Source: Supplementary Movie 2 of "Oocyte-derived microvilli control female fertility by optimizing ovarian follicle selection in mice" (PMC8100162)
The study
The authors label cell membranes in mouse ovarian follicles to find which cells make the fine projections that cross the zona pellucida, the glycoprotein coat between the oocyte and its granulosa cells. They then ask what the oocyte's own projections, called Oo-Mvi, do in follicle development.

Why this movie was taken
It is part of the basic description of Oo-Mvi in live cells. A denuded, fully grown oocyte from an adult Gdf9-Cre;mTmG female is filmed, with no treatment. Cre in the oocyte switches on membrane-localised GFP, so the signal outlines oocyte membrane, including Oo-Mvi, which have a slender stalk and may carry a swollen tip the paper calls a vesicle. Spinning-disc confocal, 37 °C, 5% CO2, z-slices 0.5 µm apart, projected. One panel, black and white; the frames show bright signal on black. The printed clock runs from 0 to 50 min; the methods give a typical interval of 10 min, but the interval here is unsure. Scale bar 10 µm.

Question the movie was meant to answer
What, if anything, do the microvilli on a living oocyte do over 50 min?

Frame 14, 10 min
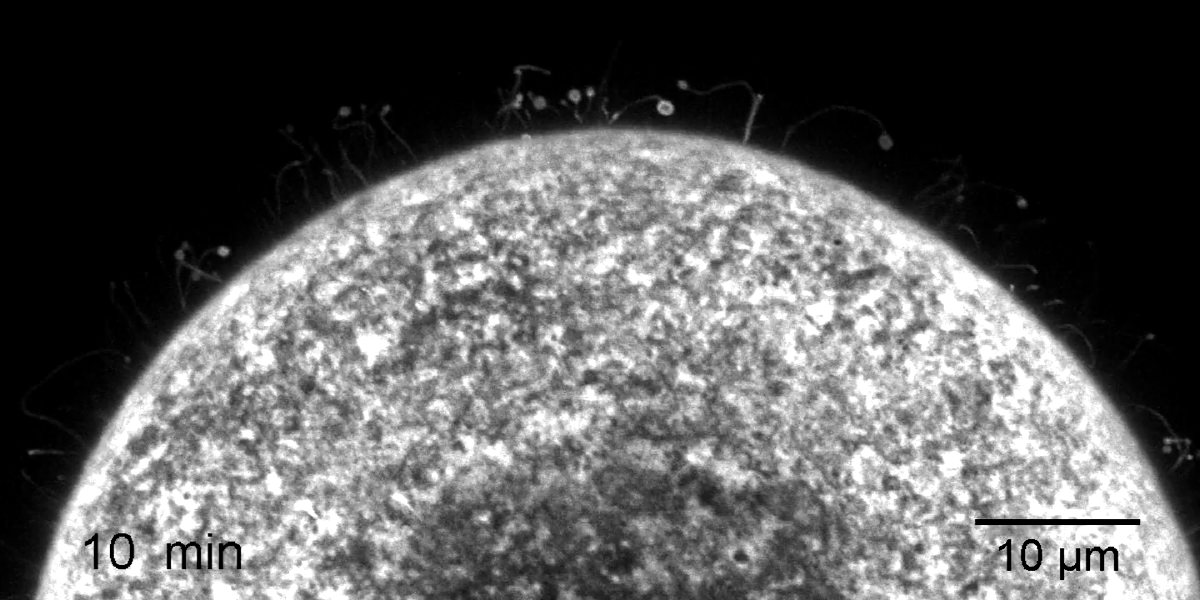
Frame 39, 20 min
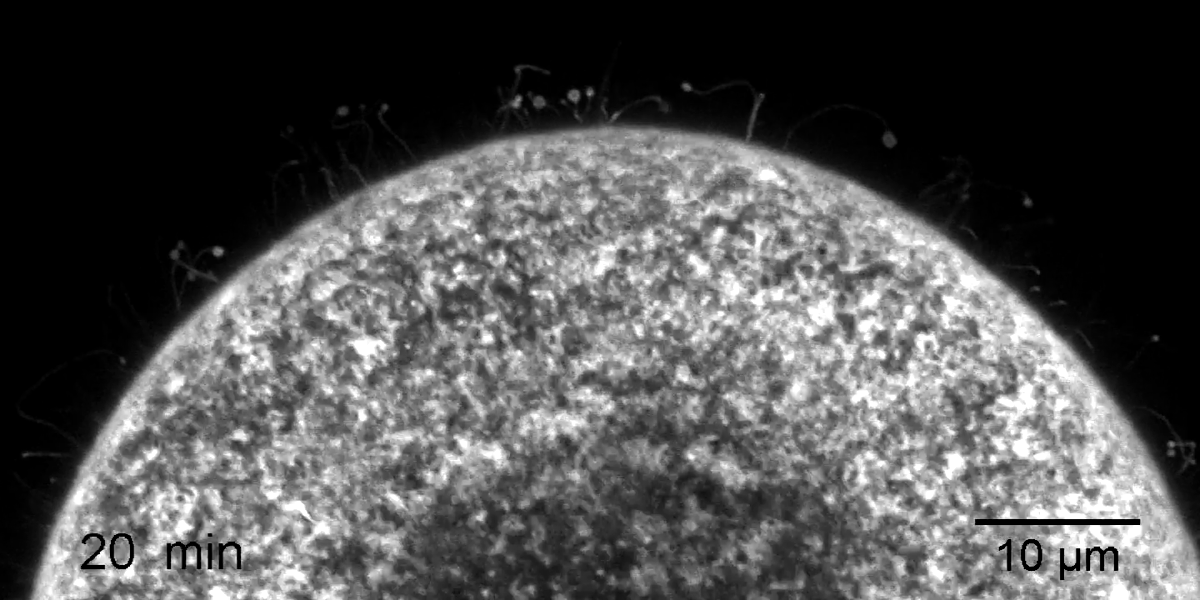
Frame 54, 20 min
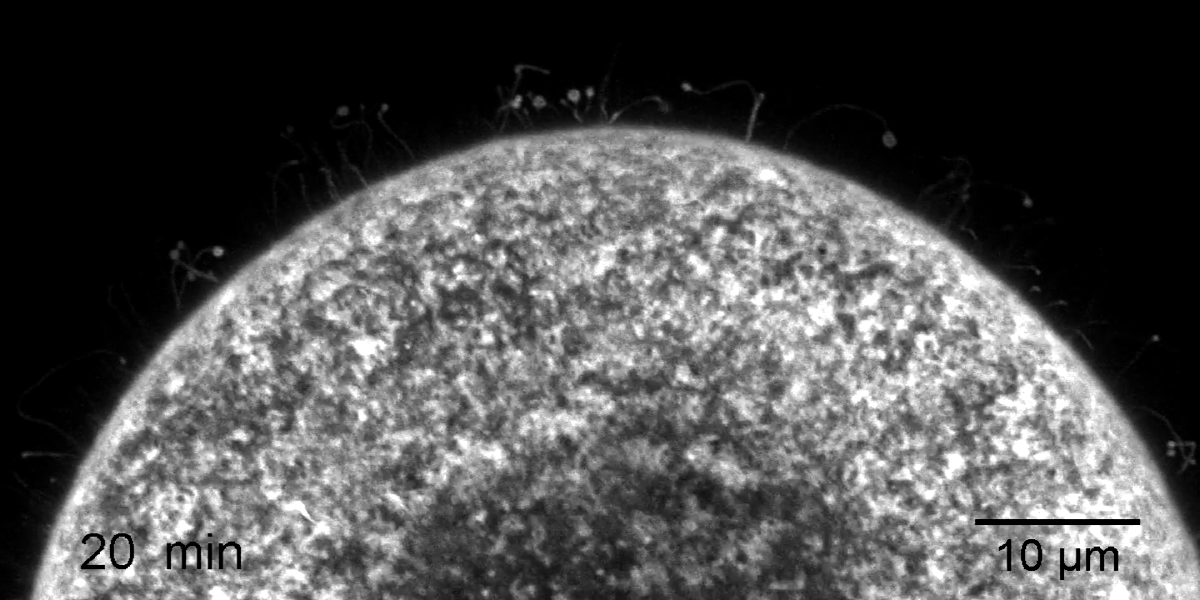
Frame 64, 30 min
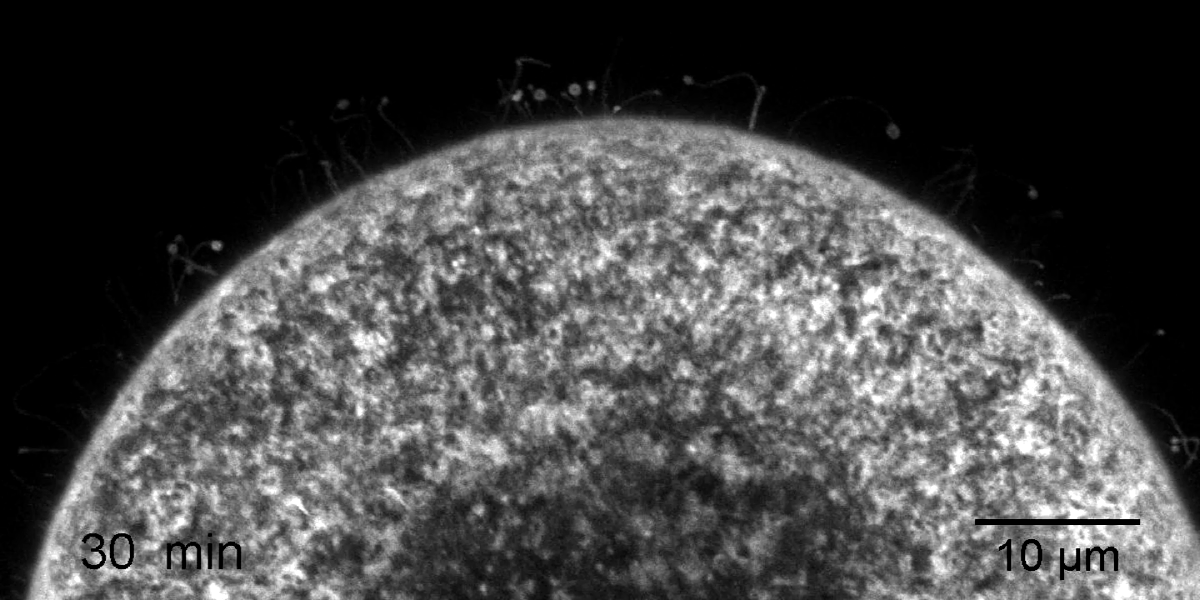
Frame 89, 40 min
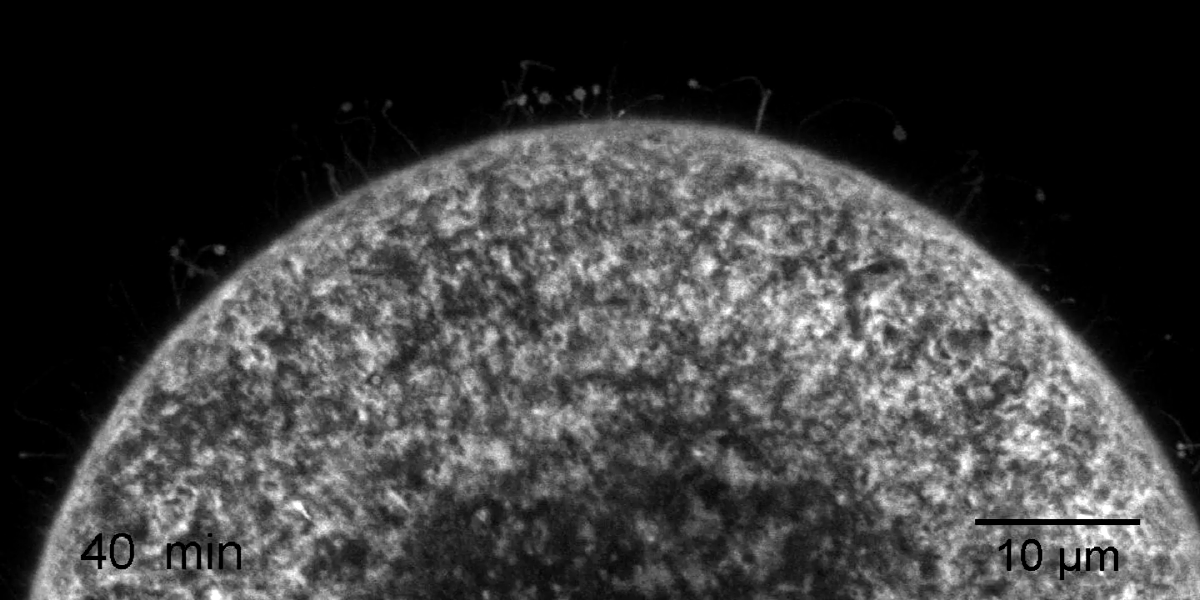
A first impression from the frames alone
A microvillus loses its large tip vesicle in two steps while its stalk survives. Frames: a rimmed vesicle about 1 µm wide at 10 min is a dim remnant with about a sixth of the signal at 20 min. The remnant is gone at 30 min and has not returned by 50 min, yet the stalk can still be traced. Neighbouring vesicles on similar stalks stay, so a general focus change or bleaching does not explain it. Inference: a remnant still joined to the stalk fits rupture, or drainage of membrane into the stalk, better than clean pinching off. The authors show this stalk as vesicle breakdown, so the event is known; the route and the fate of the membrane and contents are not shown here.

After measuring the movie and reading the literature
A microvillus tip bubble disappears; its stalk remains
On one living mouse oocyte, 1 of 12 tracked tip bubbles shrank to a faint remnant between two images 10 minutes apart and was gone in the next while its stalk stayed; this is the same single event the authors show in their Fig. 1e and Movie 3.

The decisive tests cannot be run here: there are no unprojected stacks, no images between the 10-min points, and no label for vesicle contents. What follows concerns one event on one oocyte.

Fully grown mouse oocytes carry sparse projections with a slender stalk and often a swollen tip. The file's 150 frames are six different images. At 10 min one tip is a rimmed sphere about 1 um wide, an ordinary size for these vesicles. At 20 min a dim, rimless remnant with 12-14% of the signal hangs at the stalk end. At 30 min it is essentially gone, and it does not return. The stalk remains traceable and ends in a stub.

I tracked 12 vesicles by hand. Eleven persist to 50 min; only the target is lost with its stalk in place. In the decisive interval the others keep 73-106% of their signal, so bleaching or drift alone does not explain the loss. Two further vesicles could not be scored because one met the oocyte edge and one left the field. The tracked set was chosen for visibility and gives no rate.

The observation is confirmed. The interpretation is partly supported. A residue on the stalk, and no detached body within about 5 um, favour collapse in place over clean shedding. Shedding or bending out of depth is not excluded. The stalk does not brighten, so drainage gets no support; it is not ruled out either, since label could spread into the oocyte surface within minutes (inference). The 'two steps' may be only two samples of one process. Cause and release of contents are untested.

One possible lead weakened on checking. The target brightened about 1.4-fold before collapse, the most of 12, but another vesicle brightened 1.23-fold and survived, and two dropped to about 0.67. Focus or depth coverage is a plain alternative.

The event is already in the source paper. Fig. 1e shows this projection with vesicle, remnant and bare stalk. Movie 3 shows the same data with an arrowhead, and the text calls it breakdown and builds a secretion model on it. A reviewer noted that it does not demonstrate a function. A later review repeats it as rupture. Rupture or leakage of migrasomes and shedding of macrophage filopodial tips are related precedents. This re-analysis adds numbers and controls, with no independent repeat.

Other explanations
1. Shedding of the vesicle, leaving a stump: about 13%. For: a free body could leave in 10 min. Against: a residue stays on the stalk and no detached body was found nearby. Not excluded.
2. Tip bends out of the projected depth: about 10%. For: right-flank structures fade or pass behind the edge, and one limb vesicle is hidden or lost by 10 min; brightness of single vesicles fluctuates. Against: the adjoining stalk and neighbours stay visible, and the vesicle does not return at 30, 40 or 50 min. Not excluded.
3. Bleaching, drift or display scaling alone: about 2%. Ten of 11 others fall by 6-27% and one rises 6% in the step in which the target loses 86-88%.
4. Drainage into the stalk, as a route of breakdown: no support, not excluded. The distal stalk goes 134 to 98 rather than up, but membrane label could spread into the oocyte surface within 10 min (inference).
5. Light or culture damage as the cause: cannot tell; no low-light control.

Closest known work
Nearest: PMC8100162 (opened, the source). Same oocyte, projection and event. What is left as new is only the numbers and the 11-vesicle comparison, not the biology.
PMC9893509 (opened at matching passages): review restating that vesicle rupture at the head of oocyte microvilli was captured, citing the source.
PMC9870914 (opened at matching passages): same reporter; counts Oo-Mvi number, length and vesicle diameter under simulated microgravity; no breakdown sequence in the passages read.
PMC9786993 (opened at matching passages): migrasomes rupture or leak and release signals; same logic, but on retraction fibres of migrating cells.
PMC10585809 (opened at matching passages): macrophage filopodial tip vesicles are shed; differs because the vesicle leaves rather than collapsing on its stalk.
PMC9023195, PMC8448080, PMC11257967 (not opened, search abstracts only): migrasome rupture and vesicle shedding from protrusions.

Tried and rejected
Bleaching, drift and saturation as the sole cause (no target pixel at 250 or above).
Detached body: my first blob search split the intact vesicle in two; the multi-scale search finds it whole and sees no new body nearby. It cannot see one that left the field or depth.
My first control set of three neighbours was too small: it suggested losses of 7-20% and steady brightness before collapse. With 11 the spread is wider (0.73-1.06 and 0.67-1.23), which weakens the precursor idea.
Stalk gain as a test of drainage: no gain, not decisive.
Flank and limb structures as more breakdowns: rejected, not separable from tilt or focus.
Movie 3 as a repeat: rejected, same data.
Automatic scale-bar reading failed. No targeted literature search on light damage.

